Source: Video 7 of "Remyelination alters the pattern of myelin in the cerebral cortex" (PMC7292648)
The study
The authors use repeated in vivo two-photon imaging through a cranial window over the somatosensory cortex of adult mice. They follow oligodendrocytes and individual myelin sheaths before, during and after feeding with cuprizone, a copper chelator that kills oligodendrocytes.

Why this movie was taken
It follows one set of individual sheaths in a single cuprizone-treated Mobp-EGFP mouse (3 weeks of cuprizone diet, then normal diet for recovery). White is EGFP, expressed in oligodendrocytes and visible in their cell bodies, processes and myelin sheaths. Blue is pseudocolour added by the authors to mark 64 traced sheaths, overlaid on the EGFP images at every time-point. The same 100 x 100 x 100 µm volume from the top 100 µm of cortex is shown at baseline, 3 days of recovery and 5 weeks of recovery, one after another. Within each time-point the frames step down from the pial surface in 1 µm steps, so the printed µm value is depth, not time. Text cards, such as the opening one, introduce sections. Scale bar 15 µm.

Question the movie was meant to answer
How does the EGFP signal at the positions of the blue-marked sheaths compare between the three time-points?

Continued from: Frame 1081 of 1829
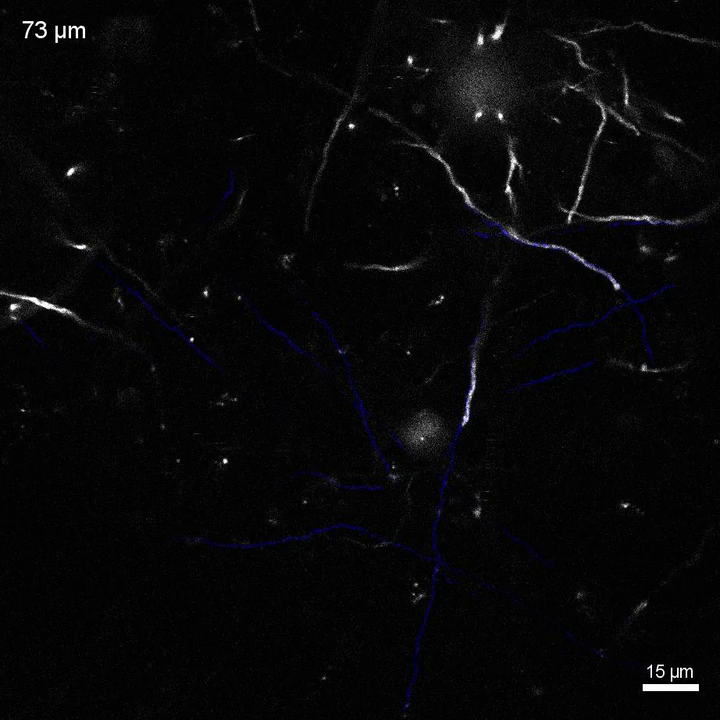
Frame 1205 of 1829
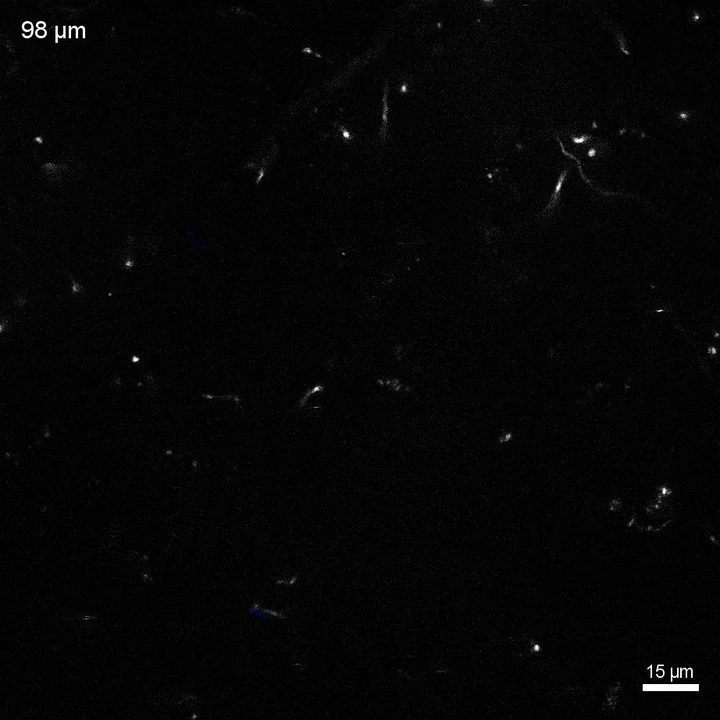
The new oligodendrocyte's sheaths reach into the deeper planes, while much of the rest of this depth has lost its cells and sheaths. Its soma blurs out by about 86-90 µm, and nearby traces still carry EGFP at 77-86 µm. These smooth sheaths follow the bends of more beaded baseline ones, which fits early replacement better than survival. Farther away, several long traces are bare, one crossing much of the field at 90 µm, although a faint strand at 81-86 µm shows that some membrane persists.

The three baseline somata centred between about 80 and 100 µm have no counterpart now, although deep structures nearby still line up with baseline to within about 2 µm in depth. This supports death of those cells rather than a depth mismatch.

By 86 µm another traced sheath ends at a bright tip, and no matching EGFP continues beyond it, although the baseline sheath did. It is probably a new internode that has not yet covered the old length, or has been remade shorter. At 98 µm one trace remains beside a short EGFP segment. One granule cluster was already here at baseline, so it is more likely autofluorescent lysosomes than cuprizone debris.

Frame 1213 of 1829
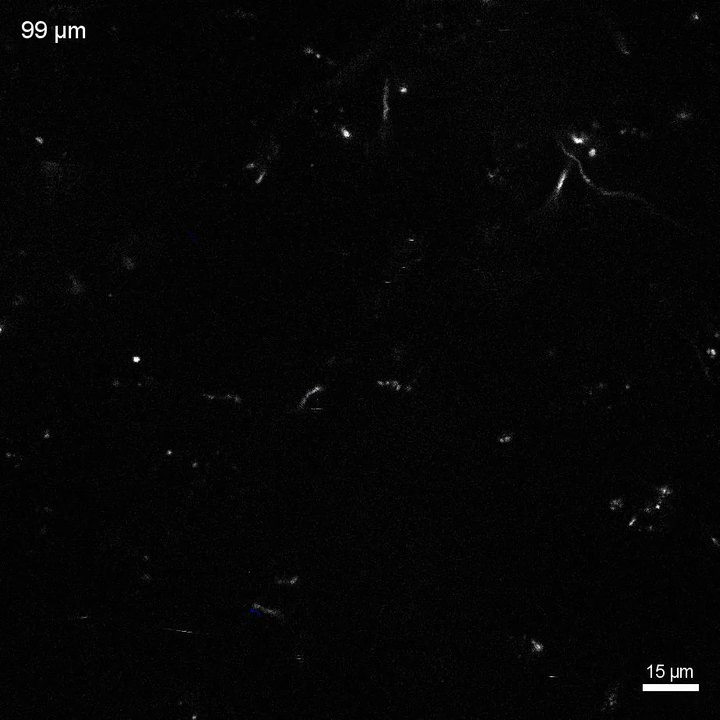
Some oligodendrocyte membrane is present at the bottom of the peak-demyelination volume, although no soma comes into focus here. The tissue does not visibly change over this 1 µm step. A thin, winding EGFP-positive process is in focus over a longer stretch at 99 µm, so it runs nearly flat and continuous rather than as a row of fragments. No such process lay here at baseline, when an intact soma stood nearby, so it has probably grown or moved in since. It passes close to the end of a thicker, straighter segment that was already in nearly this position at baseline. This may be a process meeting its sheath, or two structures crossing. The parent cell could lie shallower, deeper or outside the volume.

Of the two marked positions left, one still lies beside a short EGFP segment and the other has no matching signal. Both are too short here to decide survival. The bright granules remain ambiguous between myelin debris and autofluorescent lysosomes.

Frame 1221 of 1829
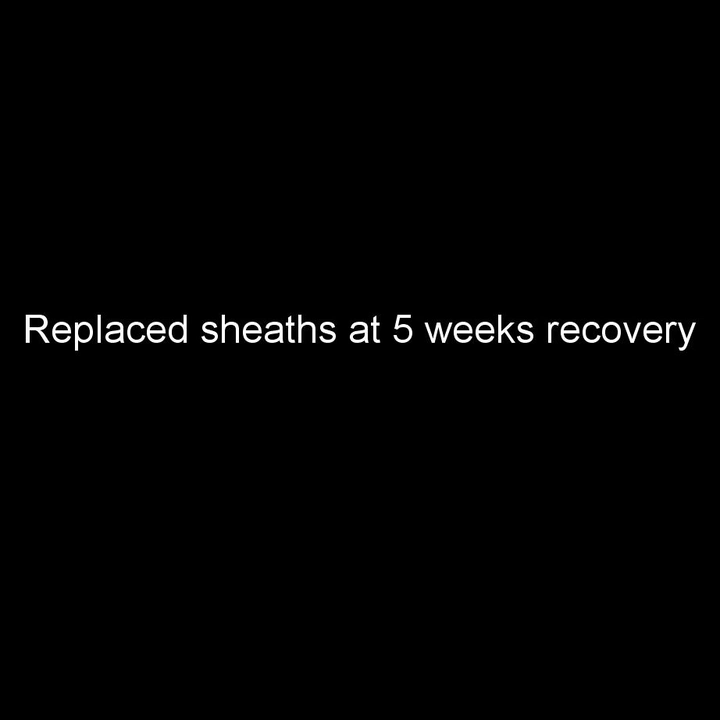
Between these volumes the mouse has had almost five more weeks on normal diet, long enough for precursors to differentiate and for new oligodendrocytes to wrap axons. No tissue is visible on the card. At 100 µm, the last peak-demyelination plane, the winding process and short segments were present with no new soma.

The word "replaced" fits the large peak-stage cell, which stood where no baseline soma lay. The EGFP already along nearby traces was therefore probably early replacement rather than survival. Replacement had evidently started near that cell while most other marked positions were bare, so "peak demyelination" describes the balance of loss and repair, not a time before repair.

The coming depths can test whether this spreads. Continuous EGFP along formerly bare traces would mean the old positions are covered again, and further somata in new places would point to new cells as the source. In other work, remyelinating oligodendrocytes also cover previously bare axon (PMC7525521), so untraced sheaths matter too.

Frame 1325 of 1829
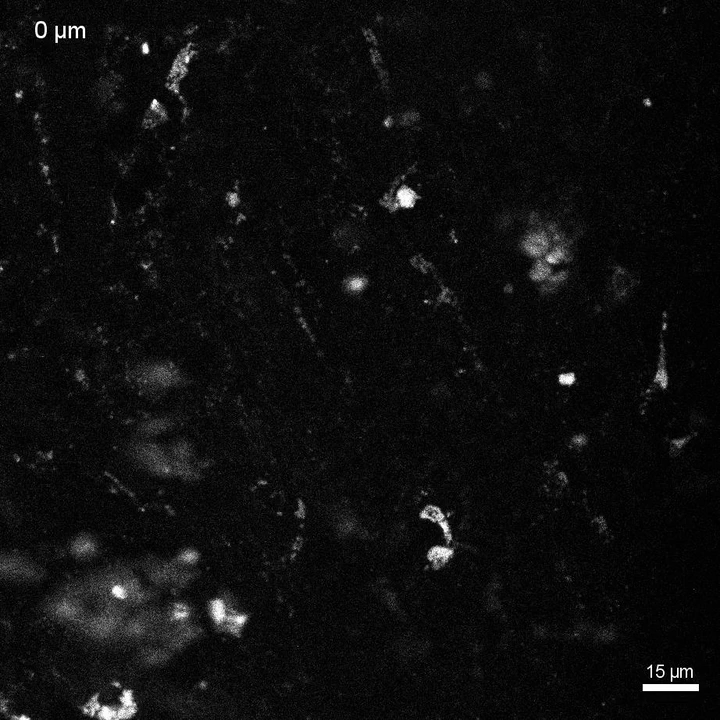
The five-week volume also opens in the covering membrane, so this depth cannot yet show whether new oligodendrocytes have restored the old sheath pattern. As in both earlier volumes, there are no traced positions and no smooth internodes; the thin lines present are broken, granular strings, more like flattened meningeal or vessel-associated cells than myelin.

Several compact bodies are very bright: a comma-shaped pair, a lobed cluster and a ragged ring around a dark gap. Their granular, process-poor form fits macrophages or perivascular cells packed with autofluorescent lysosomes. They seem more numerous than my earlier notes describe at 0 µm. Resident cells may have accumulated lipofuscin or cleared debris, or macrophages may have gathered under the window. A slightly different starting plane or brighter imaging could explain it equally well, and no marker shows myelin inside them. The broad hazy patches are probably cells or membrane just out of focus.

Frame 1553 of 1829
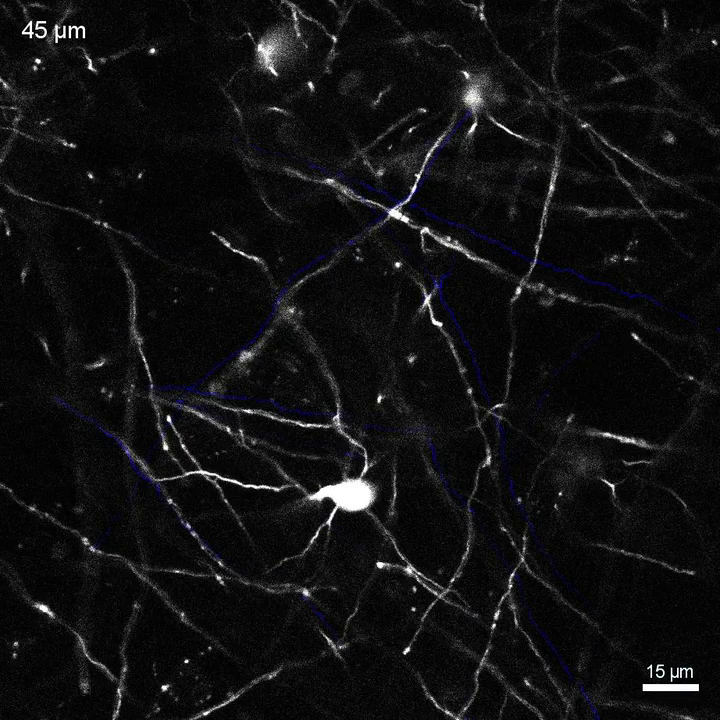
Oligodendrocyte membrane again covers many marked positions in upper layer 1, so remyelination has reached at least part of the old pattern. Where most traces at 14–26 µm were bare at peak loss, many now have continuous EGFP along or just beside them from 15 µm down, most clearly two roughly parallel sheaths at 30 µm.

Two bright somata come into sharp focus between 30 and 45 µm, each sending out branched processes. Neither position held a soma at baseline or at peak loss, so these are probably new cells from surviving precursors, though only lineage tracing or daily imaging could prove it. No rounded soma remains where the condensed sphere lay at 34 µm, which supports that cell's death.

At 45 µm one long trace runs parallel to a bright sheath but several micrometres away. The whole overlay is displaced by this much relative to the earlier volumes, while the sheath lies almost exactly where the marked one lay at baseline, so this is a replaced position rather than myelin on a neighbouring axon. A few faint traces still lack clear EGFP. Many untraced sheaths are also present; whether these cover formerly bare axon needs baseline comparison.

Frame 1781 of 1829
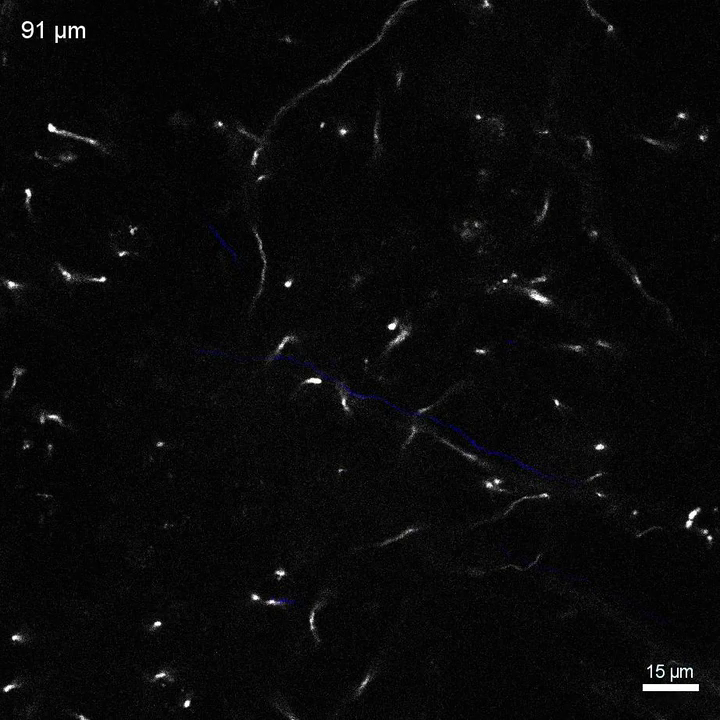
Myelin now extends again through the middle and deeper planes, so restoration of the old pattern is not limited to upper layer 1. At 53–84 µm most marked positions have a continuous EGFP sheath running beside them with the same bends. The traces mostly sit a few micrometres to the same side of these sheaths because the overlay is displaced; many sheaths themselves lie close to their baseline positions.

Three more somata sharpen between about 53 and 68 µm, each with processes, two of them about 40 µm apart by the scale bar. They have different histories. One is the large peak-stage cell, now with a soma of ordinary width, as expected of a maturing new oligodendrocyte. One lies where a shrunken body lay at peak and an intact soma at baseline, so it is probably an injured survivor, though a new cell in the same place is not excluded. The third lies where no soma was seen before and is probably new.

By 91 µm no soma is in focus, whereas baseline somata reached this depth, suggesting replacement cells sit elsewhere. A long trace here has only partial EGFP beside it, yet a continuous sheath follows a similar course at 84 µm. A depth shift may therefore mimic incomplete repair.

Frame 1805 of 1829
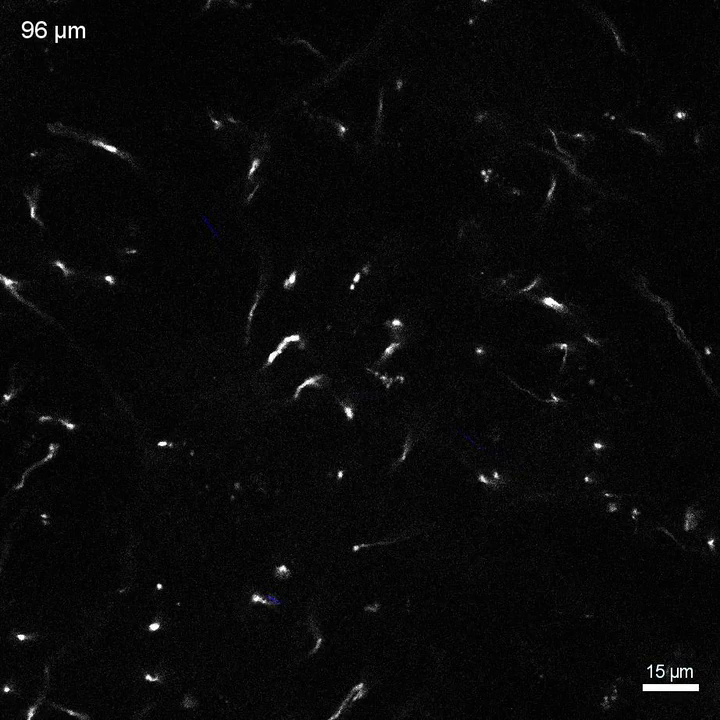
Deep oligodendrocyte membrane follows the steep layout seen at the bottom of the baseline volume. Many short segments and dots persist from 91 to 96 µm while shifting slightly, as steep sheaths would. Another sheath slants into focus near one edge, and the long strand opposite fades as it passes above the plane.

The partial EGFP beside the long trace fades by about 93 µm, while pieces of the trace last to 95–96 µm. This fits the remade sheath lying slightly shallower than its mark, so the bare trace here is weak evidence of failed repair. A shorter trace still lacks matching EGFP, so restoration there remains unproven. The lower one still has a bright segment at its end, much as at peak loss, so this membrane may have persisted rather than been replaced.

No soma comes into focus. A fine process ending at a bright spot by 96 µm probably joins a sheath, while the granular chain that sharpened from 93 µm could be lysosomes or debris.

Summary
Cortical oligodendrocytes each wrap many axons, and their overlapping arbors build a sparse myelin pattern. At baseline (frames 105–605), several intact cells supplied continuous sheaths, with marked ones plentiful from about 30 to 85 µm.

After three weeks of cuprizone and three days of recovery (frames 717–1213), most marked positions were bare and most baseline somata were gone. Two compact bodies at or near baseline soma positions (about 34 and 63 µm) were shrunken, injured or dying cells. Repair had probably already begun: a large oligodendrocyte at about 50–65 µm stood where no baseline soma lay, and smooth sheaths near it followed old marked paths.

By five weeks (frames 1325–1805), EGFP sheaths again followed many old positions. Three somata lay where none had been before, the large peak-stage cell remained with a smaller soma, and one soma occupied the place of the shrunken 63 µm body, probably a survivor. Precursors that survive cuprizone probably supplied the new cells, but the movie does not show their origin. Renewed myelin along the old bends suggests that many axons persisted and could be wrapped again. Changes within each volume reflect depth, and only comparisons between volumes show loss and repair.

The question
EGFP accompanies nearly all marked positions at baseline (frames 333–561), is missing from most at three days (785, 845–853, 1081, 1205), and lies along or beside most again at five weeks (1553, 1781). Across depth bands, and allowing for local tissue shift, about 96–99% of marked length had EGFP nearby at baseline, 19–37% at peak and 68–86% at five weeks. Unrelated positions gave about 6–33%, 0–13% and 11–44%, so the last figure is partly inflated by dense new myelin. The movie therefore shows loss followed by restoration clearly as a pattern, but only partly sheath by sheath. At five weeks the overlay is displaced as a block, by about 6 µm on the scale bar, so a parallel offset there does not mean a different axon. The bar implies a field about 190 µm wide, not 100, so lateral sizes are uncertain. Because these sheaths were selected as "replaced", this movie cannot give the fraction restored; companion movies of the same volume trace 24 sheaths lost without replacement and 37 novel ones.

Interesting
1. Loss and repair overlap. The large peak-stage cell (frames 980–1045) was absent at baseline and still present at five weeks, its soma reduced from about 1.6 times baseline width to ordinary width. New cortical oligodendrocytes elsewhere show this shrinkage (PMC8072161). I am confident that no soma was there at baseline, but less sure how much nearby membrane is its own. Daily imaging would show when each sheath formed.

2. EGFP stopped at blunt tips along marked paths at 73 and 86 µm during peak loss, but continued farther along those paths at five weeks. Probably new sheaths lengthened or new neighbours joined them. Labelling axons and nodal proteins would distinguish these.

3. One oligodendrocyte at about 63 µm was intact at baseline, shrunken with a beaded process at peak, and bright with processes at five weeks in the same place. It may have survived severe injury; a new cell in exactly the same place seems less likely, because elsewhere new cells do not arise where old ones died (PMC8072161). Confidence is moderate without imaging between these dates.

4. At 90–100 µm a straight segment appears in all three volumes, but the winding process beside it only at peak and five weeks, so that process is probably new rather than a survivor. No soma lay by 91 µm at five weeks, where baseline cells had been, although sheaths were present. Replacement cells may rebuild old positions from different soma locations.

